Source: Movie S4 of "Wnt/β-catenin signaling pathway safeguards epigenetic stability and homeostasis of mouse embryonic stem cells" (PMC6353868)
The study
The authors compare mouse embryonic stem cells (mESCs) kept in serum + LIF for few passages (young passage) or many passages (old passage), looking at Wnt/β-catenin activity, DNA methylation and the ability to differentiate. Two lines are used, E14 and GS1.

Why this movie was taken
It is one of four time lapses of embryoid bodies, one each for young- and old-passage cells of each line, used to assess differentiation. This one shows embryoid bodies from old-passage GS1 mESCs (129 Sv, about 50 passages) at day 12 of differentiation without LIF. Cells were grown in hanging drops, then in suspension, and moved to gelatin-coated dishes on day 5. Single greyscale panel, apparently transmitted light (imaging mode not stated for the movie); no fluorescent marker is mentioned. One frame every 10 s, 49 frames, printed clock 00:00 to 08:00 (mm:ss). Scale bar 1000 µm. The frame interval is long compared with a typical beat, so individual beats would not be resolved.

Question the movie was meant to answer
Is there beating (contractile movement) in these embryoid bodies during the recording, and if so, where?

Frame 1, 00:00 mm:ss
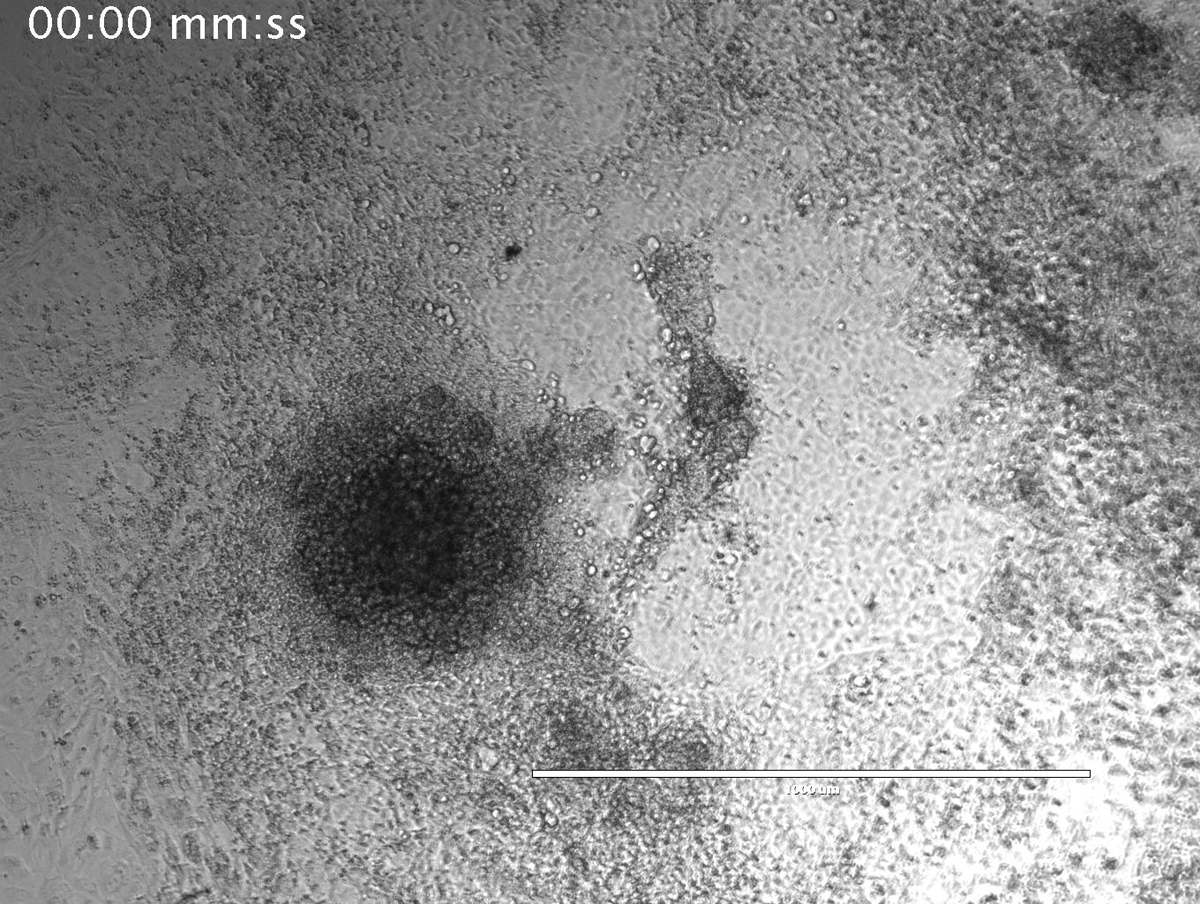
A week after settling on gelatin, these old-passage GS1 embryoid bodies have attached and spread into a mixed, multilayered outgrowth. One body keeps a compact core about 400 µm across, so thick with cells that little light passes, and its edge thins into crowded cells. Next to it, a flat sheet of polygonal, tightly apposed cells looks epithelial, while elongated cells at the far margin look more mesenchymal; without markers, these identities are guesses. A ridge of piled cells with rounded, bright cells along it crosses the thin sheet; the rounded ones may be dying, dividing or loosely attached.

Without LIF, self-renewal signalling falls and aggregated mESCs generate derivatives of all three germ layers. In other mESC cultures, some mesoderm becomes cardiomyocytes by about days 7 to 10. Their pacemaker-like cells fire spontaneously, calcium enters and is released from internal stores, sarcomeres shorten, and gap junctions spread the beat through a patch that tugs on its neighbours.

The movie asks whether old-passage cells, whose Wnt/β-catenin activity and DNA methylation are being compared with young ones, reach that contractile state. A single frame cannot show beating. At one frame per 10 s, it would appear as irregular back-and-forth displacement of one patch, distinct from slow migration or whole-field drift.

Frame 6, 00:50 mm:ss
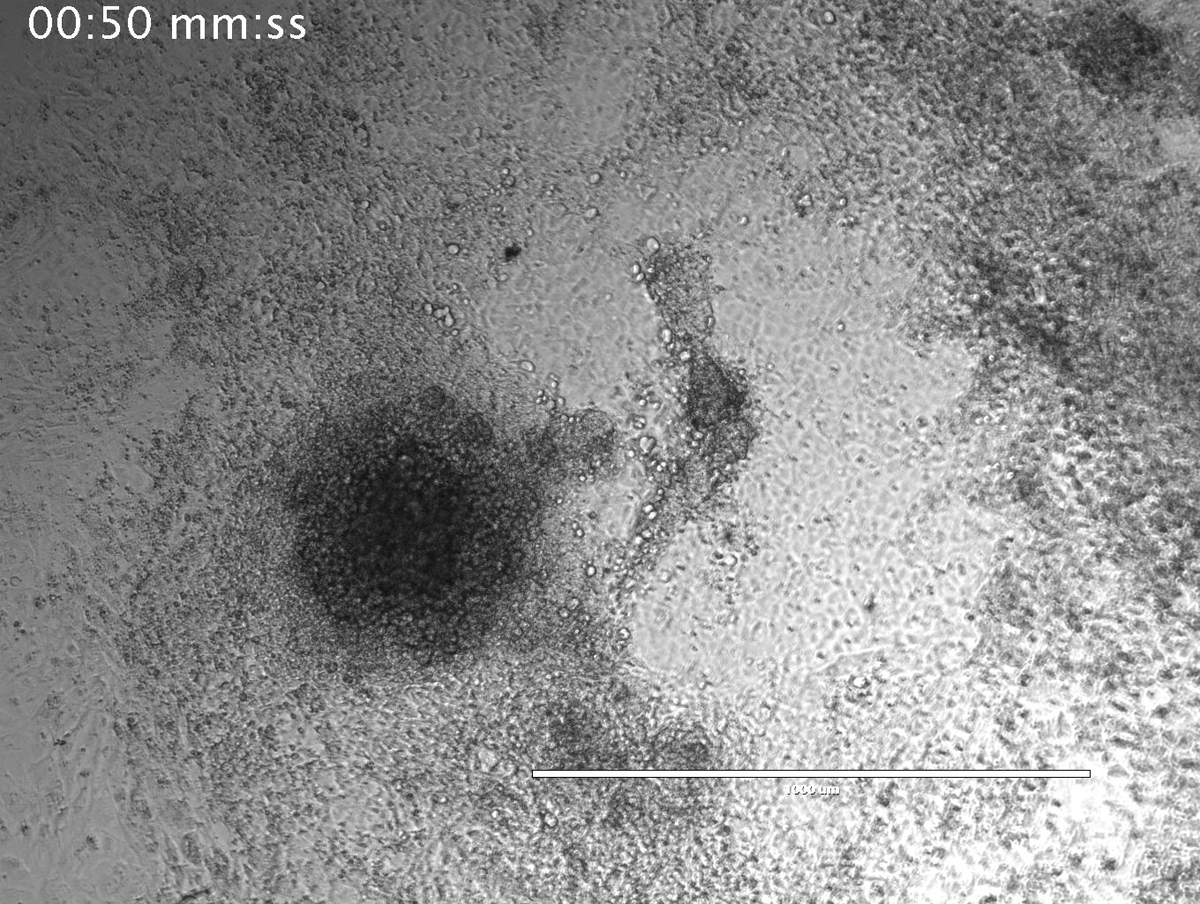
The outgrowth holds still over these 50 seconds, with no patch that contracts and relaxes. The whole field slides together by about 2 µm, as a moving dish or stage would make it, and within that shift no region moves against its neighbours by more than about 0.3 µm between snapshots. The compact core, the small lobe at its side and the ridge of piled cells keep their outlines and spacing, and the rounded cells along the ridge keep their places. Those rounded cells are useful tethers: a beating patch beneath or beside them would be expected to tug them back and forth.

This weakens the case for strong, widespread beating but doesn't exclude it. Six snapshots could all catch a patch relaxed, especially if its contractions are brief or infrequent. A sampled twitch of even 1 µm should show, in the cells visible over the core too, so the remaining hiding places are brief beats between snapshots and a focus buried too deep to move those cells. The lack of slow change is unsurprising, since cells migrating at a typical tens of micrometres per hour would move less than a micrometre in this time. Quiescence alone therefore says little about whether cardiomyocytes have formed.

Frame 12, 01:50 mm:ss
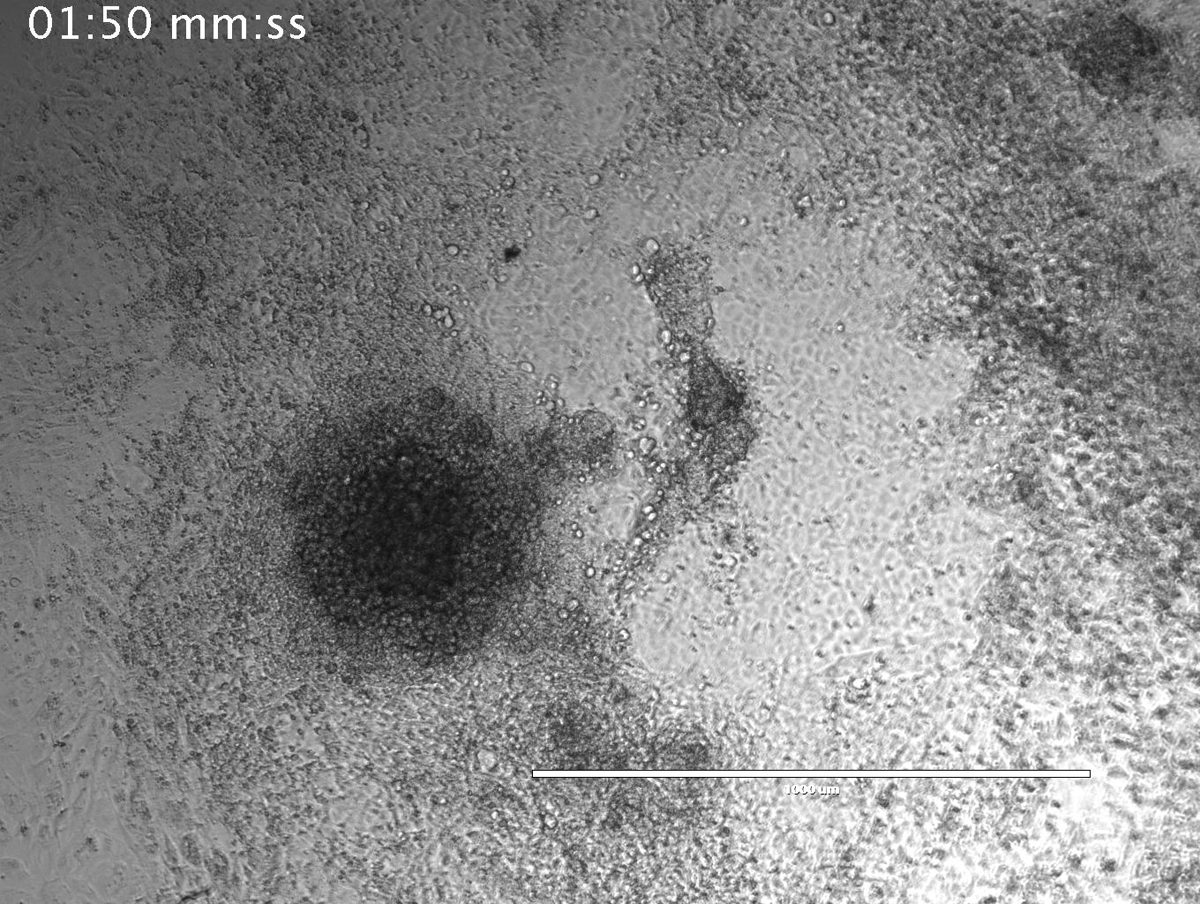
The outgrowth again stays mechanically quiet, with no patch that shortens and relaxes. The boundary where the thin, epithelial-looking sheet meets the thicker multilayered tissue keeps its contour, and a fine strand along the lower part of the sheet stays neither stretched nor slackened. Cells in both layers hold position. A contractile focus in the thick tissue would probably tug on this thin sheet, so its stillness argues against strong beating nearby.

Twelve samples now make chance a weaker explanation. If a patch spent about a third of each cycle visibly displaced, and the sampled phases were independent, all twelve would miss it less than 1% of the time. Brief twitches, long pauses or a rhythm locked to the 10 s interval could still escape. These regions may contain mostly non-cardiac derivatives, or cardiomyocytes too few or immature to move the tissue; stillness alone cannot separate these, or tie it to passage number.

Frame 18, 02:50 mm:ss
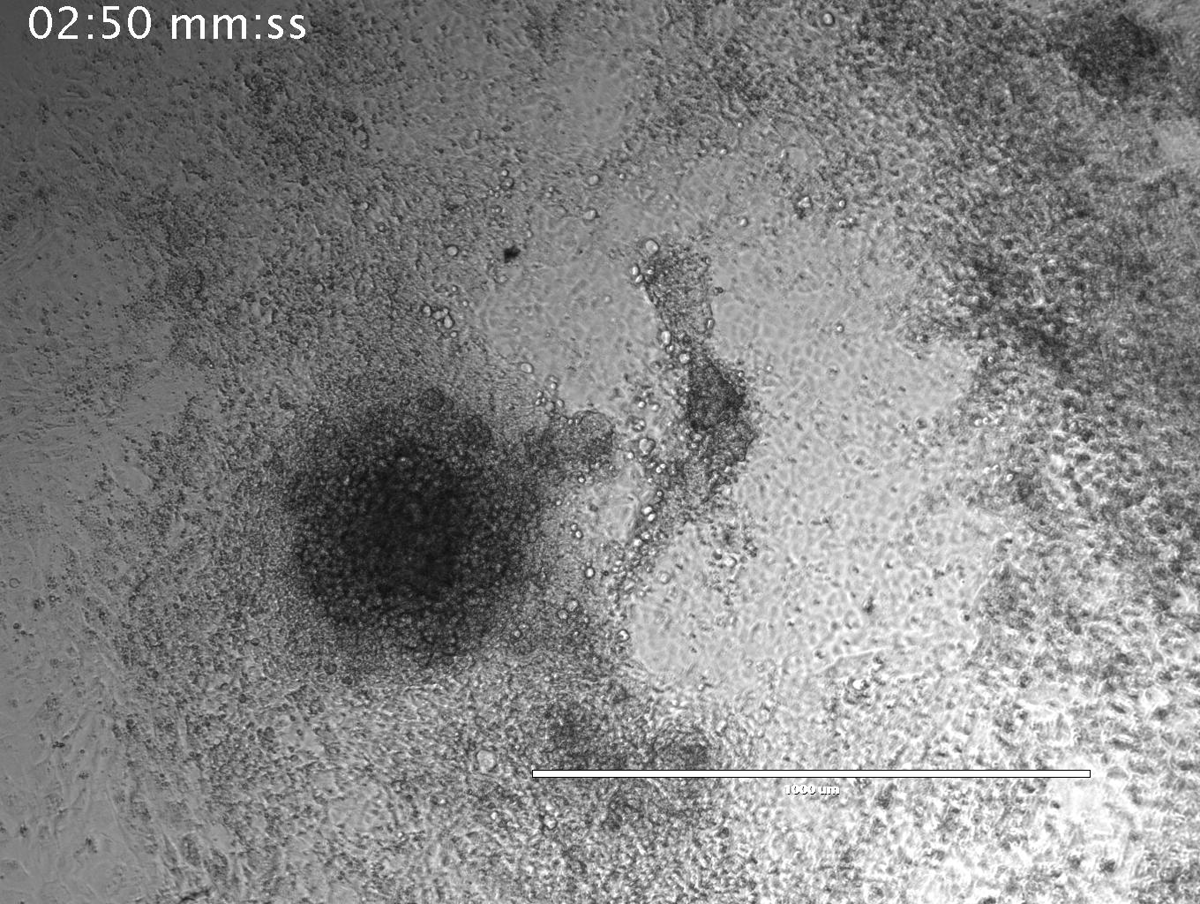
The outgrowth stays mechanically quiet for another minute, with no patch seen to contract and relax. The narrow bridge joining the small lobe to the compact core keeps its length, and the piled ridge and the scalloped margin of the thick tissue hold their contours. The bridge is a useful gauge: rhythmic shortening in the outer core would probably pull on the lobe, so its steadiness argues against a strong contractile focus there, though not against a weak one deeper inside.

Stillness does not mean the tissue is free of force. Epithelial and mesenchymal cells generally sustain tension through non-muscle actomyosin, balanced by adhesion to neighbours and substrate, and such a balance would look static over a minute. What is missing is visible phasic contraction of the cardiomyocyte kind. Eighteen samples now make frequent, large beats in the thinner regions unlikely, while brief or very small twitches remain possible.

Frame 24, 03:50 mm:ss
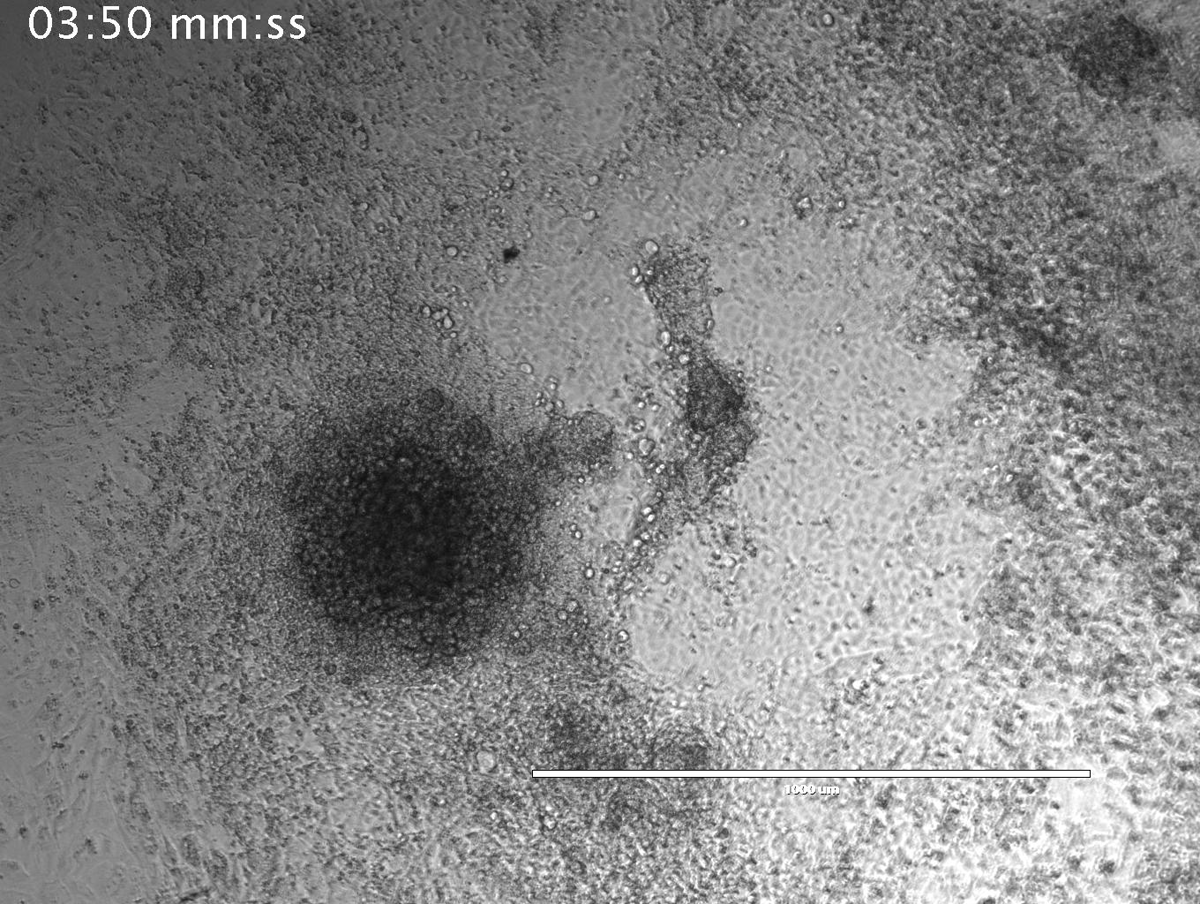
The outgrowth does not visibly change over this minute: no patch contracts and relaxes. The thick multilayered tissue facing the thin sheet keeps its cell pattern and contour, and the second dense aggregate at the far edge of the culture stays still too, so the absence of visible beating is not confined to the area around the main core.

With 24 samples, even a patch displaced for only a tenth of each cycle would escape detection about 8% of the time, if the sampled phases are independent. Spontaneous beating in mESC-derived cardiomyocytes is often around one or more beats per second, so frequent, sizeable contractions in the thinner tissue now look unlikely. Cardiomyocytes could still be present but silent: pacemaker firing and calcium cycling slow on cooling, and culture temperature is not given for this recording. The movie therefore bears on contractile activity, not directly on whether cardiac cells have formed.

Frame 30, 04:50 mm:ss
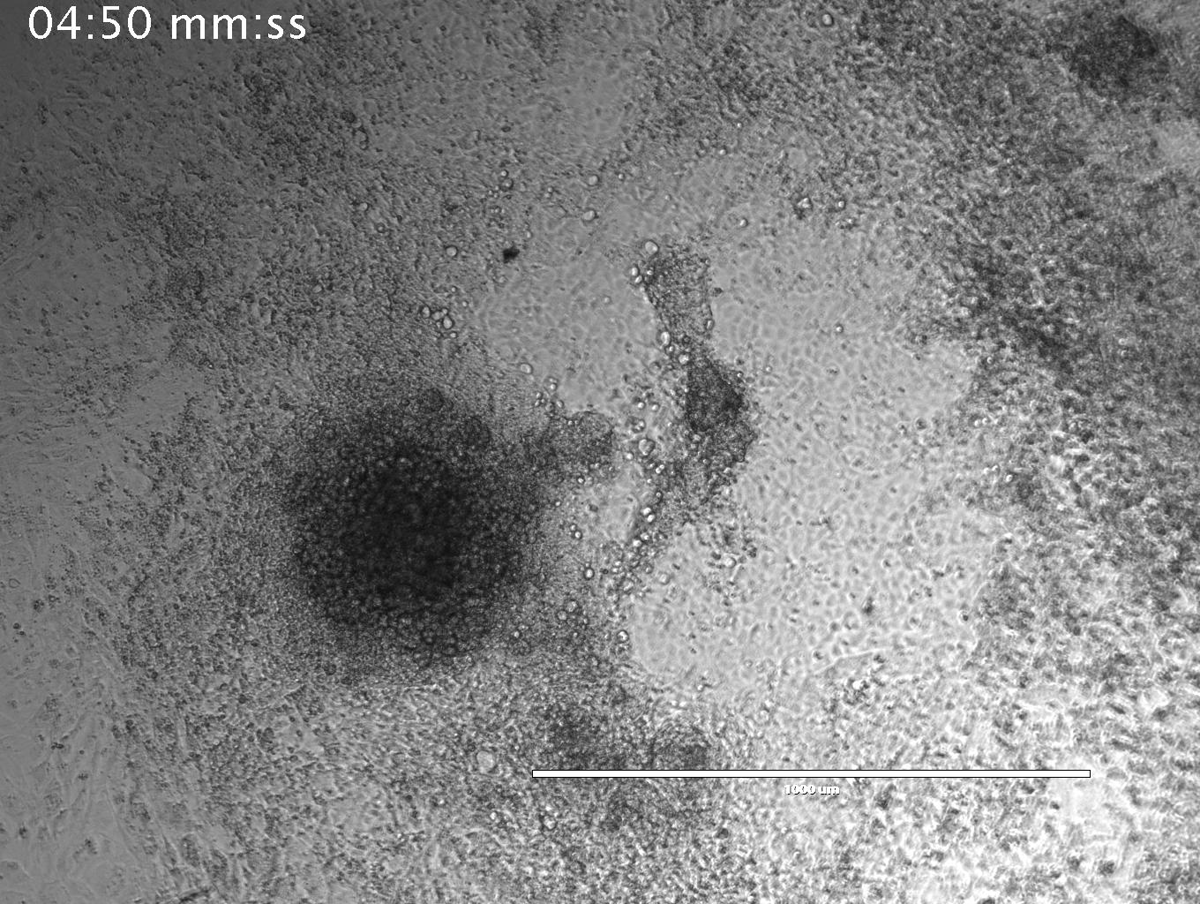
The outgrowth still shows no contraction and relaxation: the ridge, the lobe beside the compact core, and the border between thick tissue and thin sheet hold their shapes. With 30 samples, a patch visibly displaced for a tenth of each cycle would escape detection about 4% of the time if the phases are independent, so only briefer, smaller or hidden beats remain plausible.

The rounded cells along the ridge also keep their positions and outlines. Active apoptotic blebbing typically reshapes a cell's surface over seconds to minutes, so their steadiness gives no support for it, although blebs of a few micrometres would be hard to resolve here. Cells already dead, loosely attached or paused in mitosis could all stay round this long; mitotic rounding often lasts tens of minutes. The stillness therefore doesn't settle their fate, and it says nothing further about which lineages formed.

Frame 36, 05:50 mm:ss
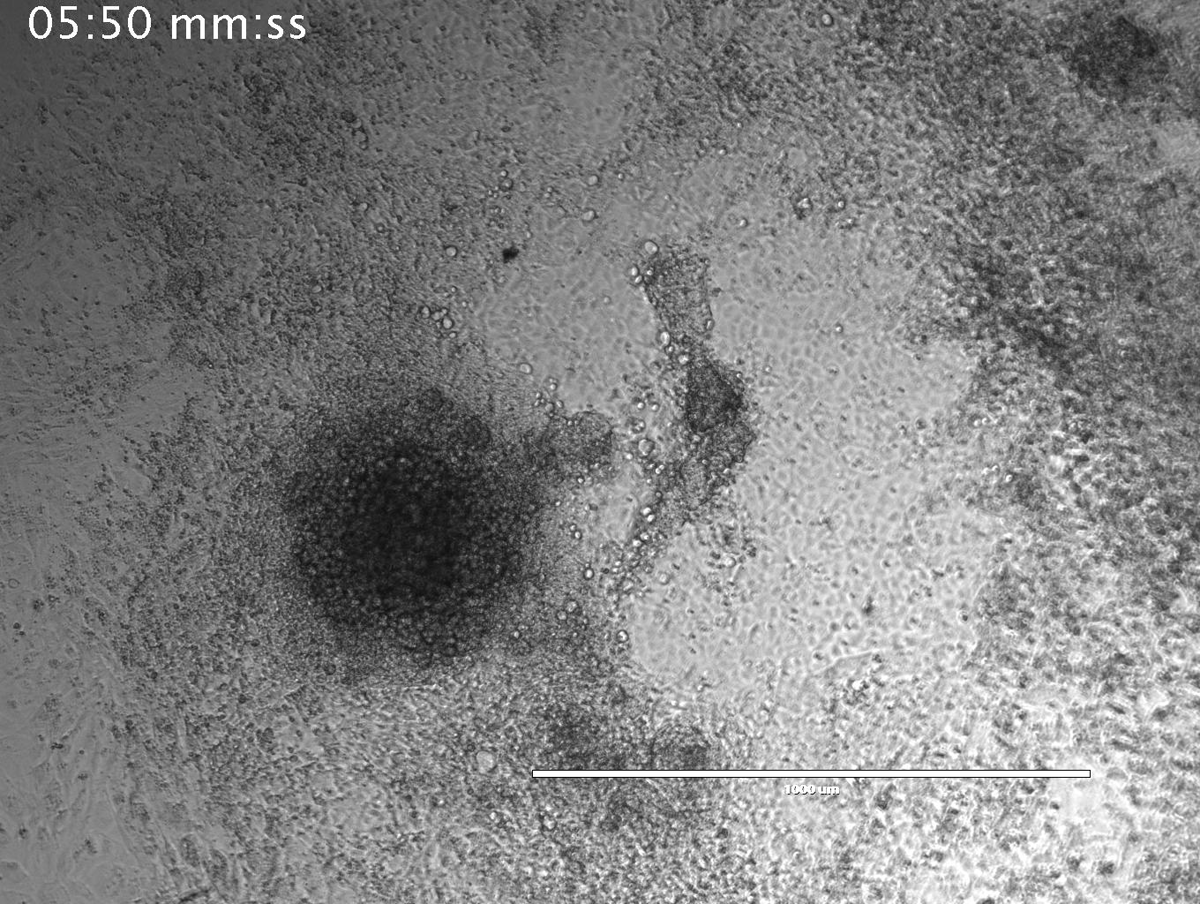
The outgrowth stays mechanically quiet for a sixth minute. The compact core, its side lobe and the two small dense clumps beyond its lower edge keep their outlines and spacing, and the faint texture differences within the core come without any displacement of its margin. If the sampled phases are independent, 36 still samples put a rough 95% upper limit of 8% on the share of time any patch in the thinner tissue is visibly displaced, low for sustained beating.

One possible cause lies upstream. In other mESC work, Wnt/β-catenin signalling is needed early to form mesoderm but must fall later for cardiac progenitors to be specified, so mistimed activity can reduce cardiomyocyte yield at either step. Altered Wnt control in these old-passage cells could therefore leave few contractile cells, but that is a guess: this movie reports neither Wnt activity nor lineage, and one recording cannot separate passage effects from variation between embryoid bodies.

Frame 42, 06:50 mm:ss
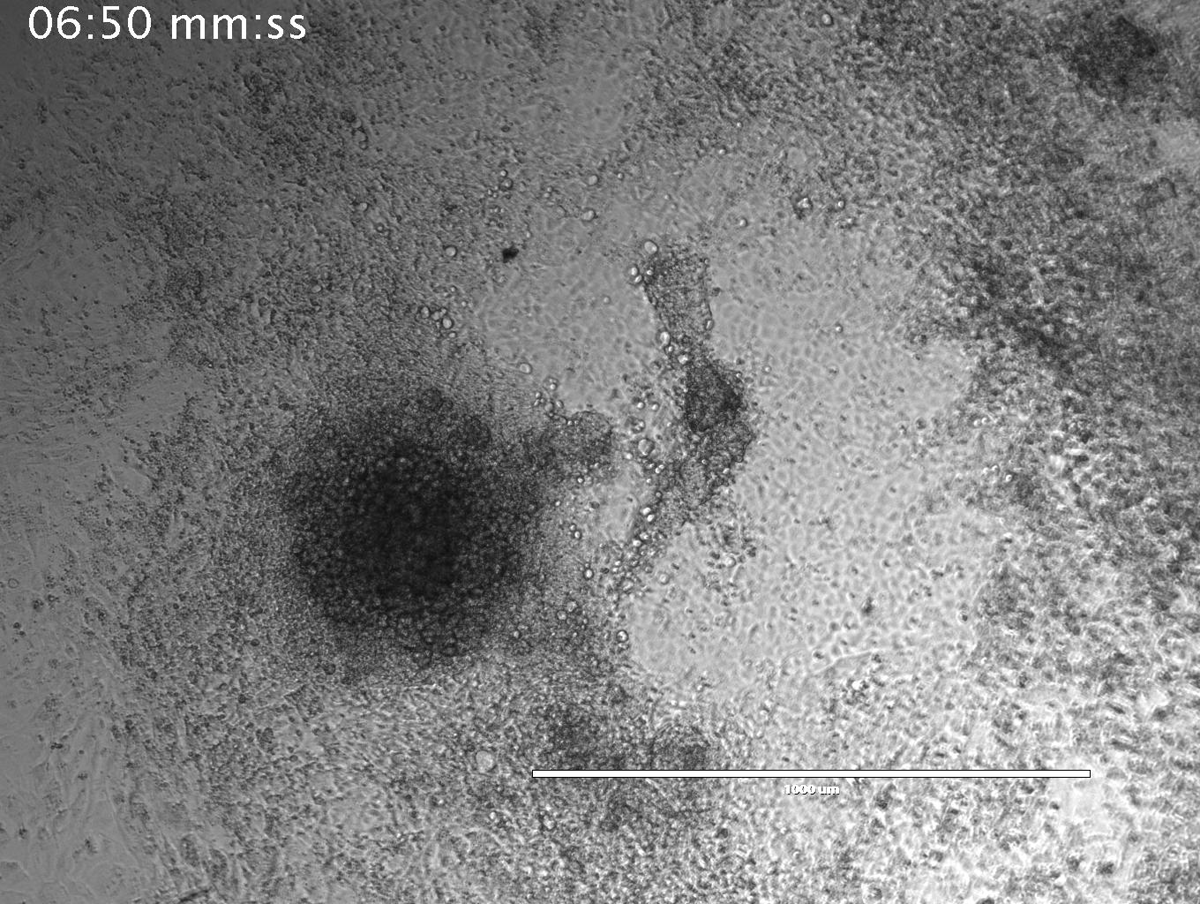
The outgrowth remains mechanically quiet for a seventh minute. Where the thin sheet meets the thicker tissue, cells on both sides keep their arrangement, and the fine strand between them neither buckles nor tightens, so neither layer visibly pulls on the other.

This stillness also bears on slower contractile cells. Smooth muscle usually shortens over seconds to tens of seconds, because its myosin must first be phosphorylated by calcium-calmodulin-activated myosin light-chain kinase and then cycles slowly. In other mESC cultures, gut-like structures can contract a few times per minute, generally at later stages. Contractions lasting tens of seconds would span several samples here, so missing them by chance is much less likely than missing brief cardiac twitches. No such slow shortening appears in the thinner tissue or among the cells visible over the compact core, which stay within about 0.2 µm of one another's motion between snapshots. Smooth-muscle cells could still be present but immature, unstimulated or holding steady tone, and a contraction deep in the core that moves none of the cells above it would be missed.

